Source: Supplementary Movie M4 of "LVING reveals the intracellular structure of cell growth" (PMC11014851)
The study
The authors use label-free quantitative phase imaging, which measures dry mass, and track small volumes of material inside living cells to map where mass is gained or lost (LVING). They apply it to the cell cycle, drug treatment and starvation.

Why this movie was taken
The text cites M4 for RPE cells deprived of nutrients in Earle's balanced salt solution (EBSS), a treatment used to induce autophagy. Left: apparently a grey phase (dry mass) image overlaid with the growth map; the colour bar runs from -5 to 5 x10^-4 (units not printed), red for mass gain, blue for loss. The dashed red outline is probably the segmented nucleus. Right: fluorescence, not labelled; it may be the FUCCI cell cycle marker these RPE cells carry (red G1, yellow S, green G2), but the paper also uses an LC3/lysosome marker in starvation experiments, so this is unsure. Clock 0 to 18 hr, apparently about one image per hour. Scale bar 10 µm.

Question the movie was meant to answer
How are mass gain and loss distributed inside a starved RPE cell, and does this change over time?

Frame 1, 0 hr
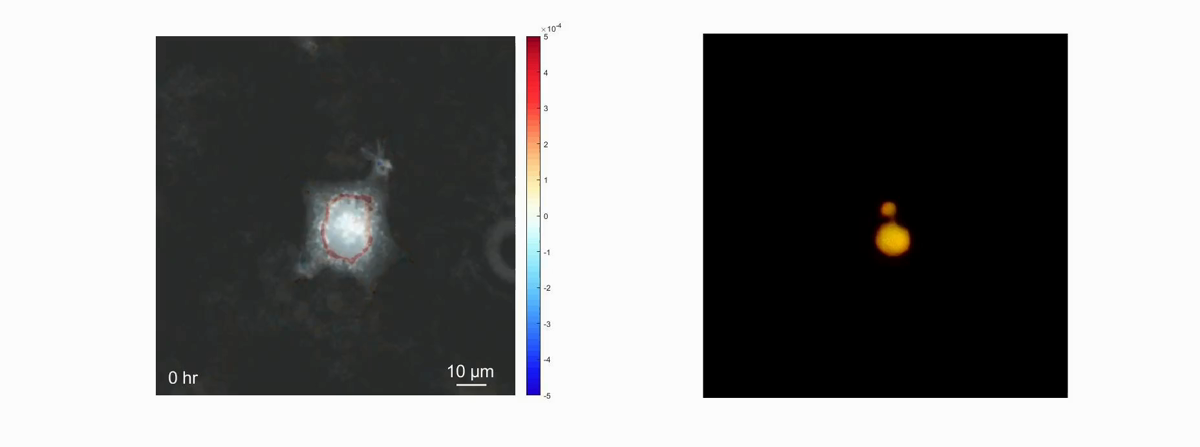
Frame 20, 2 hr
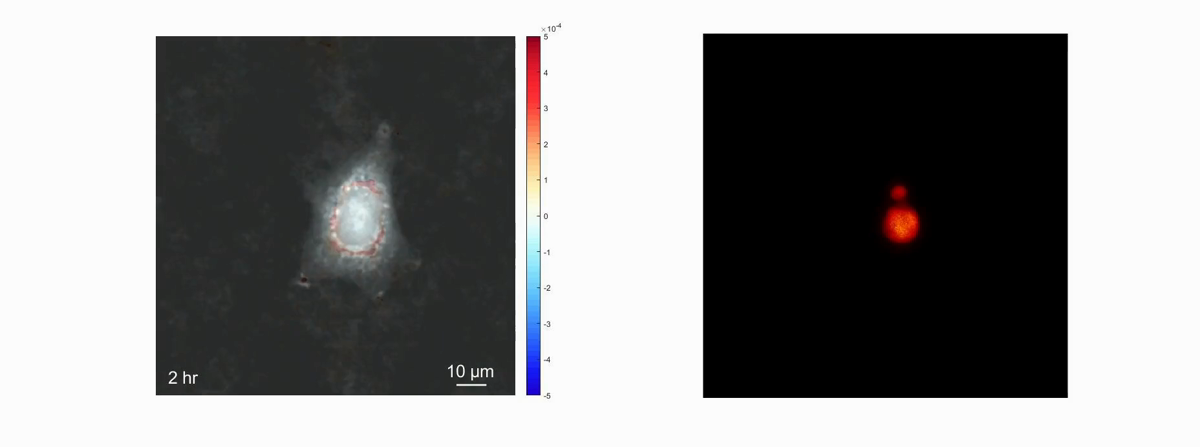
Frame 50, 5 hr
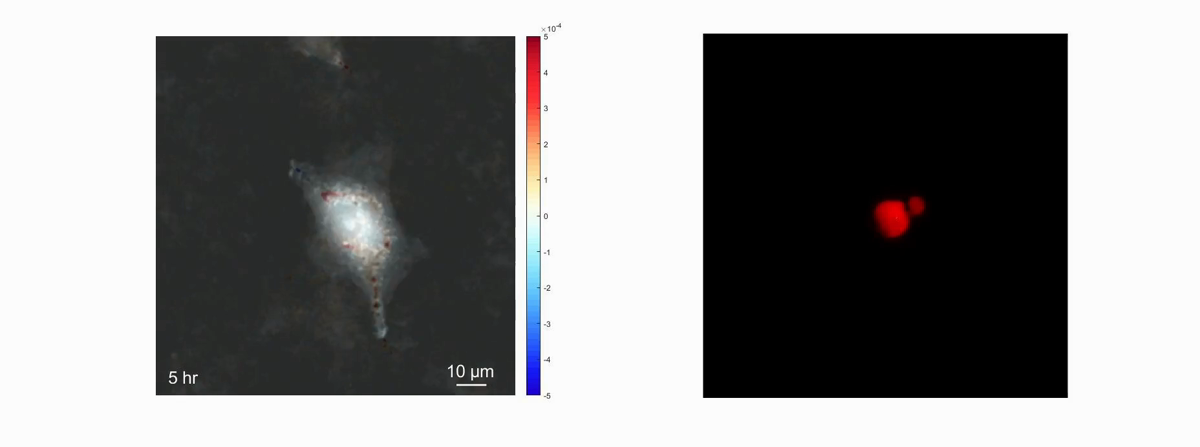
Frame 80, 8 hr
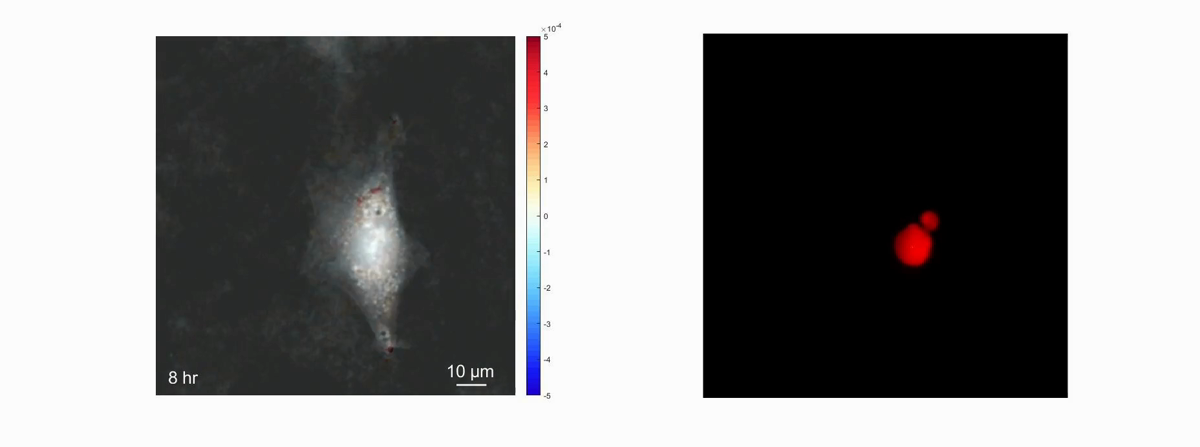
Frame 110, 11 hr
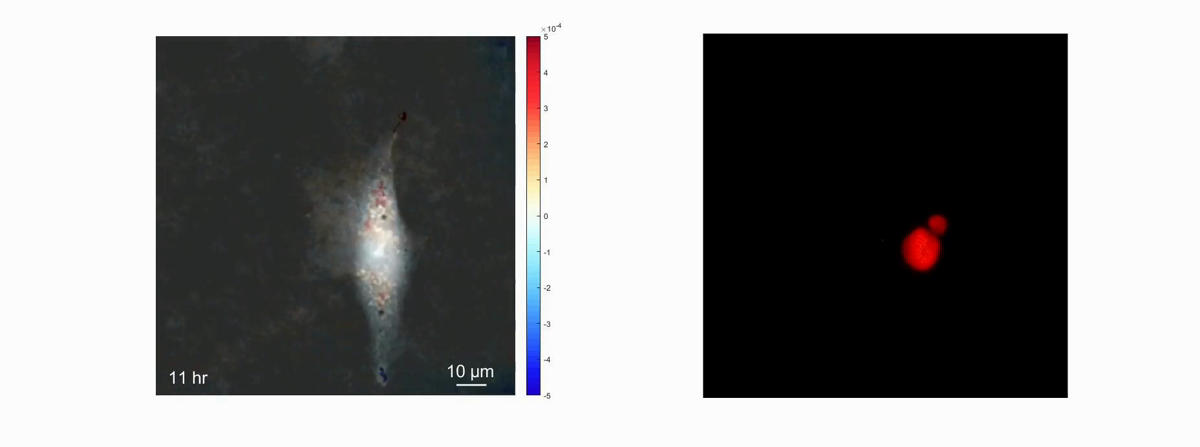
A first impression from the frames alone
A geminin-like signal is lost in the first 3 hr of starvation and returns from about 13 hr without a division. Seen: the second signal is high at 0 hr, falls at 1-2 hr, is absent by 3 hr, returns as grains and a central patch at 10-14 hr, and is high again at 17-18 hr. The cell never rounds up or divides, and the first signal stays. If this is FUCCI, a cell near G1/S would be stepping back into G1 and then approaching S phase again while still in EBSS. Stress-induced APC/C-Cdh1 reactivation before commitment is established and could explain the loss. A return without amino acids is unexpected; autophagy-derived amino acids paying for re-entry is my guess.

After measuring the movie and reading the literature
Cell-cycle green marker fades, then returns, in starvation
In one starved human cell (the only one that could be tested), the displayed green nuclear cell-cycle marker fades out within about 3 hours and climbs back from about 13 hours with no division seen, but the movie's display hides true brightness, so it cannot show that the cell reversed its cycle.

The tests that would decide this (raw channels, earlier frames, more cells, CDK2 or EdU) cannot be run from the movie, so the claim stays narrow: in 1 of 1 starved FUCCI cell, displayed green falls and returns with no division seen.

A FUCCI cell carries a red Cdt1 fragment and a green geminin fragment; green is destroyed while the APC/C ubiquitin ligase is active, chiefly in G1. The reader proposed that a cell near S phase stepped back into G1 and then tried again without amino acids.

The colour change is there. M4's panel is FUCCI by its legend, in mKO2-hCdt1/mAG-hGem RPE-1 cells. There are 19 hourly images. Core green falls 159, 118, 41, 0.2 over 0–3 hr, stays at background to 9 hr, is barely detectable at 10–12 hr and climbs 15, 28, 70, 102, 127, 156 over 13–18 hr. The satellite body follows. No rounding or division is visible.

The display limits its meaning. Red peaks near 255 in every image, so 'red stays' cannot be asserted. Green is nearly red minus an offset: the slope stays 0.84–1.17 while the offset moves from 50 to 158 and back to 68. 'Absent' is 'below the clip', and the 'central patch' is the brightest part of the nucleus crossing it first. Counting against a large change, the fitted green:red ratio does not fall over 0–2 hr (0.97, 1.21, 1.02). Depending on how the channels were scaled, the true change could be slight or several-fold. Because it is ordered over many exposures I put a true change at about 60% and display or acquisition at about 35%.

Two histories explain a true change equally well. The cell may have stepped back from G1/S, or it had recently divided, cleared leftover geminin, spent about 10 hr in G1 and entered S. Small footprint, small nucleus and a micronucleus-like body at 0 hr lean to the second; bright, smooth signals in both colours lean to the first.

No other movie repeats it (0 of 3): M3 has no FUCCI nuclei, M2 is unusable, and M1 has an uncertain, similar colour step in a fed cell. The paper discusses M4 only for declining growth; Fig. S9a–d shows apparently this cell, without FUCCI, with time labels 2–4 hr off.

The nearest opened paper shows APC/C reporter loss without mitosis after mitogen or CDK4/6 loss; related shapes and stresses are known, and DNA synthesis persists partly in the first day of amino acid loss. Only the return in EBSS would be new. Autophagy as its cause is untested.

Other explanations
1. Display scaling/clipping as main cause (about 35%). For: red pinned near maximum in every image; green follows red with a moving offset; fitted ratio does not fall over 0–2 hr; T correlates with image noise (r 0.95, n 9; yellow frames may carry compression crosstalk); the paper's fed FUCCI trace changes only about 1.2–1.3-fold over baseline (Fig. 2k); edges slightly softer at 1, 12 and 13 hr. Against: ordered change over many hours; red noise in hidden hours (4.8–6.3) is not raised as it should be if the whole image had dimmed.
2. Early-G1 residual geminin after an unseen division before the movie (about 30%), history B.
3. LC3/lysosome marker instead of FUCCI (<5%). Against: M4 legend says FUCCI and both colours are confined to nucleus and satellite; M3 shows what a cytoplasmic marker looks like. Caution: M3's legend also says FUCCI and looks wrong, so legends are not fully reliable.
4. Bleaching. Against: does not reverse to the starting level.
5. mTOR-linked transient APC/C activity change (PMC12488482): a possible mechanism within A; reported on leaving quiescence, untested here.
6. Autophagy-derived amino acids paying for the return: untested, no evidence in the movie.

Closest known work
Nearest: PMC10338338 (opened, passages): post-R MCF-10A cells reactivate APC/C and leave the cycle to a G0-like state without division after mitogen loss or CDK4/6 inhibition, more often close to S onset. Same: APC/C reporter lost without mitosis. Differs: other trigger, and no return in the passages read. Left as new, if real: the return in EBSS.
PMC12488482 (opened, passages): mTOR-driven partial transient APC/C inactivation 6–8 h before G1/S on leaving quiescence; reporter rises, falls, then rises for good in MCF-10A. Closest time-course shape; but follows mitogen addition, weak pulse.
PMC7213986 (opened, passages): H2O2 or tunicamycin reverses cell-cycle entry in a subset of MCF10A, read by falling CDK2 activity. Other stress.
PMC3747087 (opened, passages): amino acid or glutamine loss cuts BJ thymidine incorporation 50–70% in the first 24 hr, below 5% by 48 hr; bulk, single components, not EBSS. Some S-phase activity within a day of amino acid loss is therefore known.
PMC5983510 (abstract only): stress returns cells to quiescence only until APC/C-Cdh1 inactivation. PMC5569045 (abstract only): autophagy-dependent mTORC1 reactivation with glutamine. PMC3561091 (abstract only): yeast autophagy helps return to G1 in starvation.

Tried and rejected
Absolute intensity from red pixel noise: only suggestive, since yellow frames may leak green grain into red. Phase-image mass to detect a newborn cell: displayed mass is lowest at 0 hr (649k against 850k at 2 hr), but a 30% rise in 2 hr is too fast for growth alone; spreading and segmentation confound it. M1 as a clean fed control: nucleus cut by the image edge, nearly lost at 17 hr, identity doubtful at 19–21 hr. Central patch as a subnuclear geminin location: rejected, G is close to a clipped copy of R. Ringed green specks at 4 hr: isolated hot spots. An earlier 'at least two-fold' estimate of the green change: dropped, because the bound depends on the assumed clip.

